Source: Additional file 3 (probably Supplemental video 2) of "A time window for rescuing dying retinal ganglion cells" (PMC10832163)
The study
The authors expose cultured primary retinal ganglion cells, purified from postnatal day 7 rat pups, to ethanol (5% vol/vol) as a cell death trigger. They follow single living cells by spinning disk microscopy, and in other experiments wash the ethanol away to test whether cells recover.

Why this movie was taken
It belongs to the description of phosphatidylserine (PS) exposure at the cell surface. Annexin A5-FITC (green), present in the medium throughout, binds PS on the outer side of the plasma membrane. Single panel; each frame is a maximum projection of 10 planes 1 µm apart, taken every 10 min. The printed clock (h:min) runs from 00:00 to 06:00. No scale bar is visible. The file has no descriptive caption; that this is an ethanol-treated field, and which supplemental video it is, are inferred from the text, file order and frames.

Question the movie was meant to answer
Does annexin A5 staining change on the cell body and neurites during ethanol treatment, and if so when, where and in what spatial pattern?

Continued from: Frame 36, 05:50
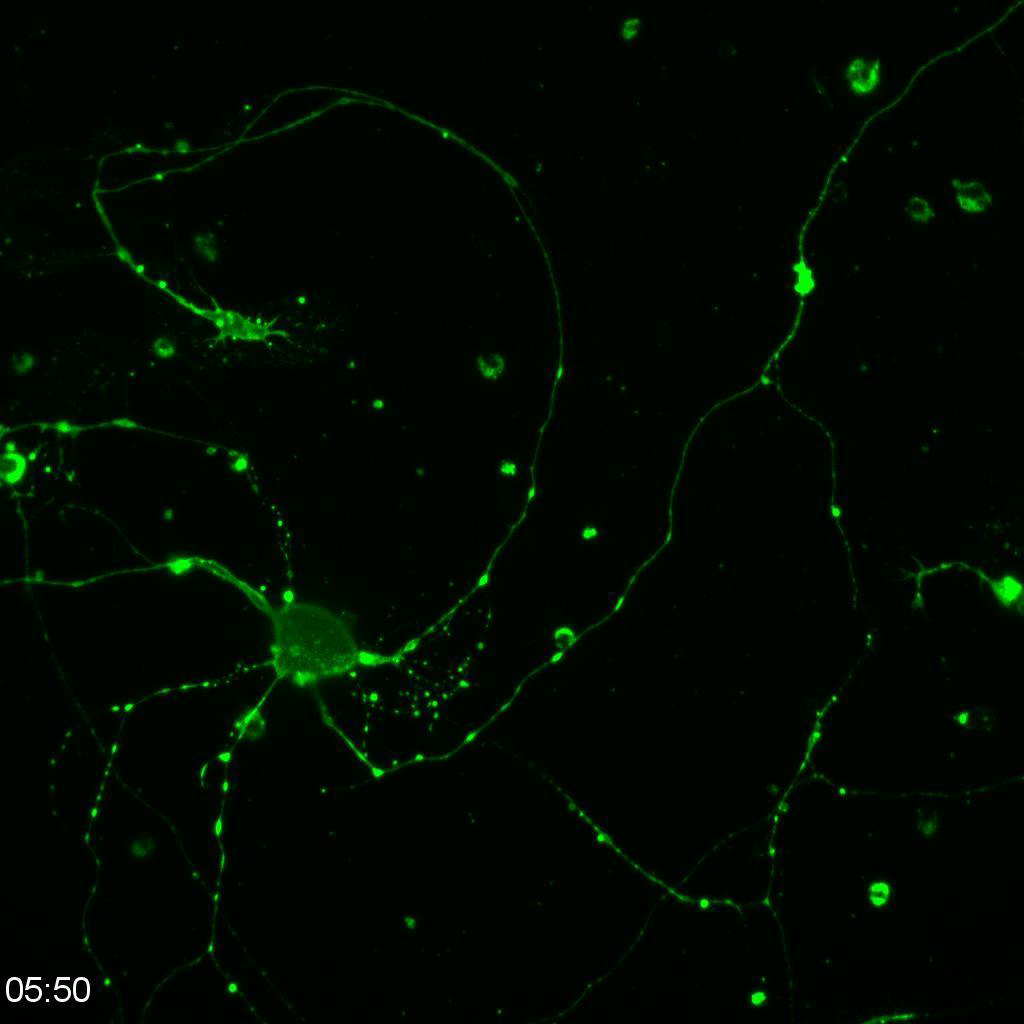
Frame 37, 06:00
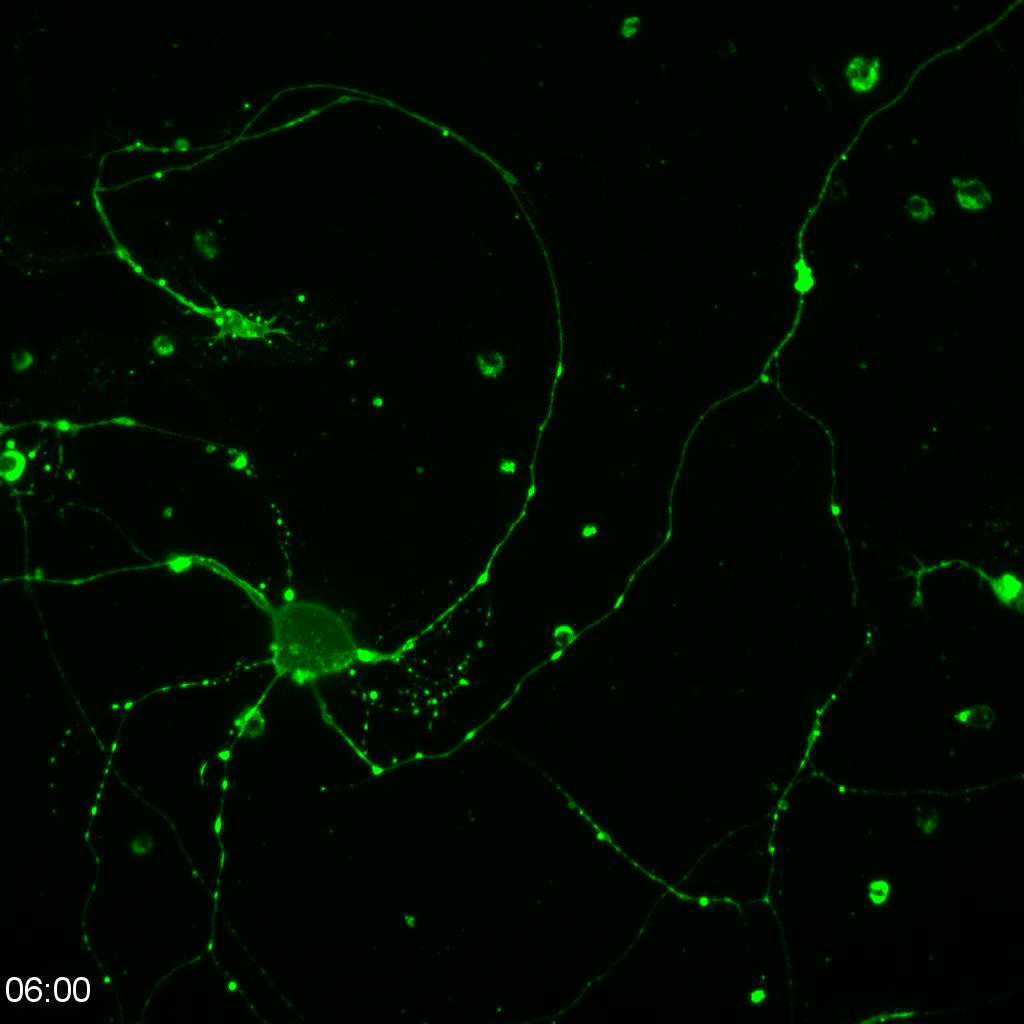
The large dying neurons have reached a slow, late phase, but exposure has not stopped everywhere. The faint round outline that appeared at 05:50 below the edge neuron is brighter at 06:00 and joins the bright body beside it. Its rim runs through two specks that had sat there since the start, so they probably marked a small annexin-negative body, or a bleb of the bright one, that is only now exposing PS. The curved tail of 02:20 to 02:50 lay along the same lower rim, so it may have been an earlier patch of exposure on this body. With no neurite attached, its cell type is unknown.

The large soma keeps its dim, even label and brighter edge, so there is still no sign of abrupt rupture. On its fragmented upper process, a bead and its neighbouring puncta pull back to the bright clump and leave a wide gap, all within this interval, probably as the last thin membrane bridge gave way.

Over six hours, then, ethanol exposed PS on long neurites only after nearly three hours and later on the large soma, with beading and fragmentation following. Without ethanol washout, this movie cannot say whether that exposure was reversible.

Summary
Healthy neurons keep phosphatidylserine (PS) on the inner face of their membrane by flippase activity, with scramblases held shut. Here that asymmetry survived long ethanol exposure, then failed locally and irregularly. Apart from bodies positive from the start, the only early changes were small: a punctate patch at one field edge from about 00:40, of uncertain nature, and a short curved tail at 02:20. By 02:50 a branched arbor began binding annexin, and almost all of it was positive by 03:00. A process carrying a spindle-shaped swelling, probably a varicosity, followed by 03:10; its label spread both ways, reaching the field edge by 03:30 and a large neuron's base by about 04:00. That soma turned positive between 04:00 and 04:10, after several of its processes. Beading was widespread by then. From 04:10 to 06:00 the large soma rounded, the paired swellings at the end of a looping neurite shrank, beads condensed, the loop drew inward and some processes broke into puncta, while PS stayed exposed. A small round outline began exposing PS at 05:50. The delay suggests accumulating damage, and not immediate lipid scrambling by ethanol. In injured sensory axons ATP loss and then calcium entry precede PS exposure [PMC8612704], yet blocking calcium influx did not prevent exposure in another study [PMC6214901], so neither cause can be assigned here. The soma showed no sudden surge in annexin, so the frames give no sign of abrupt rupture, though a slow leak remains possible.

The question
Yes: annexin staining changes on both neurites and cell bodies. The 00:00 and 01:40 frames show no newly labelled neurite or whole soma; 03:20 shows the first arbor and the spindle-bearing process; by 04:10 the large neuron's processes and then its soma are positive. Label is continuous along neurites at first, then concentrates in beads and puncta; the large soma is dimmer and fairly even, with a brighter edge (05:00, 06:00). The movie answers timing and pattern clearly for this field, but mechanism and direction only partly. Neurite ownership is uncertain, unlabelled survivors are invisible, and no membrane-integrity dye or identified untreated field is shown. The 02:40 image repeats 02:20, so first neurite onset lies between 02:30 and 02:50.

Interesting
1. One label front moved inward along the spindle-bearing process to the large soma at roughly one and a half to two and a half soma widths per 10 minutes, and also outward from where it began, much like the two-way PS wave reported after axon injury in ganglion cells [PMC8448818]. The arbor, by contrast, lit up almost at once. In companion movies of the paper a soma turns positive together with or before its nearby neurites, so soma-last is not a general rule. Sparse cell fills with calcium imaging would assign ownership and test for a calcium wave.

2. The large neuron's upper process fragments while several others joined to the same soma remain continuous to 06:00. Degeneration may be controlled branch by branch, perhaps through local NAD loss or calpain. I am fairly sure of the difference, unsure of the cause. SARM1 loss or calpain inhibition, with axon and dendrite markers, would test it.

3. The edge neuron, PS-positive at 00:00, keeps its branches for six hours, while newly positive neurites bead within about an hour. It may have died earlier and become structurally inert, or exposed PS while stable. The persistence is clear, its viability unknown. Propidium iodide and a mitochondrial potential dye would distinguish these.

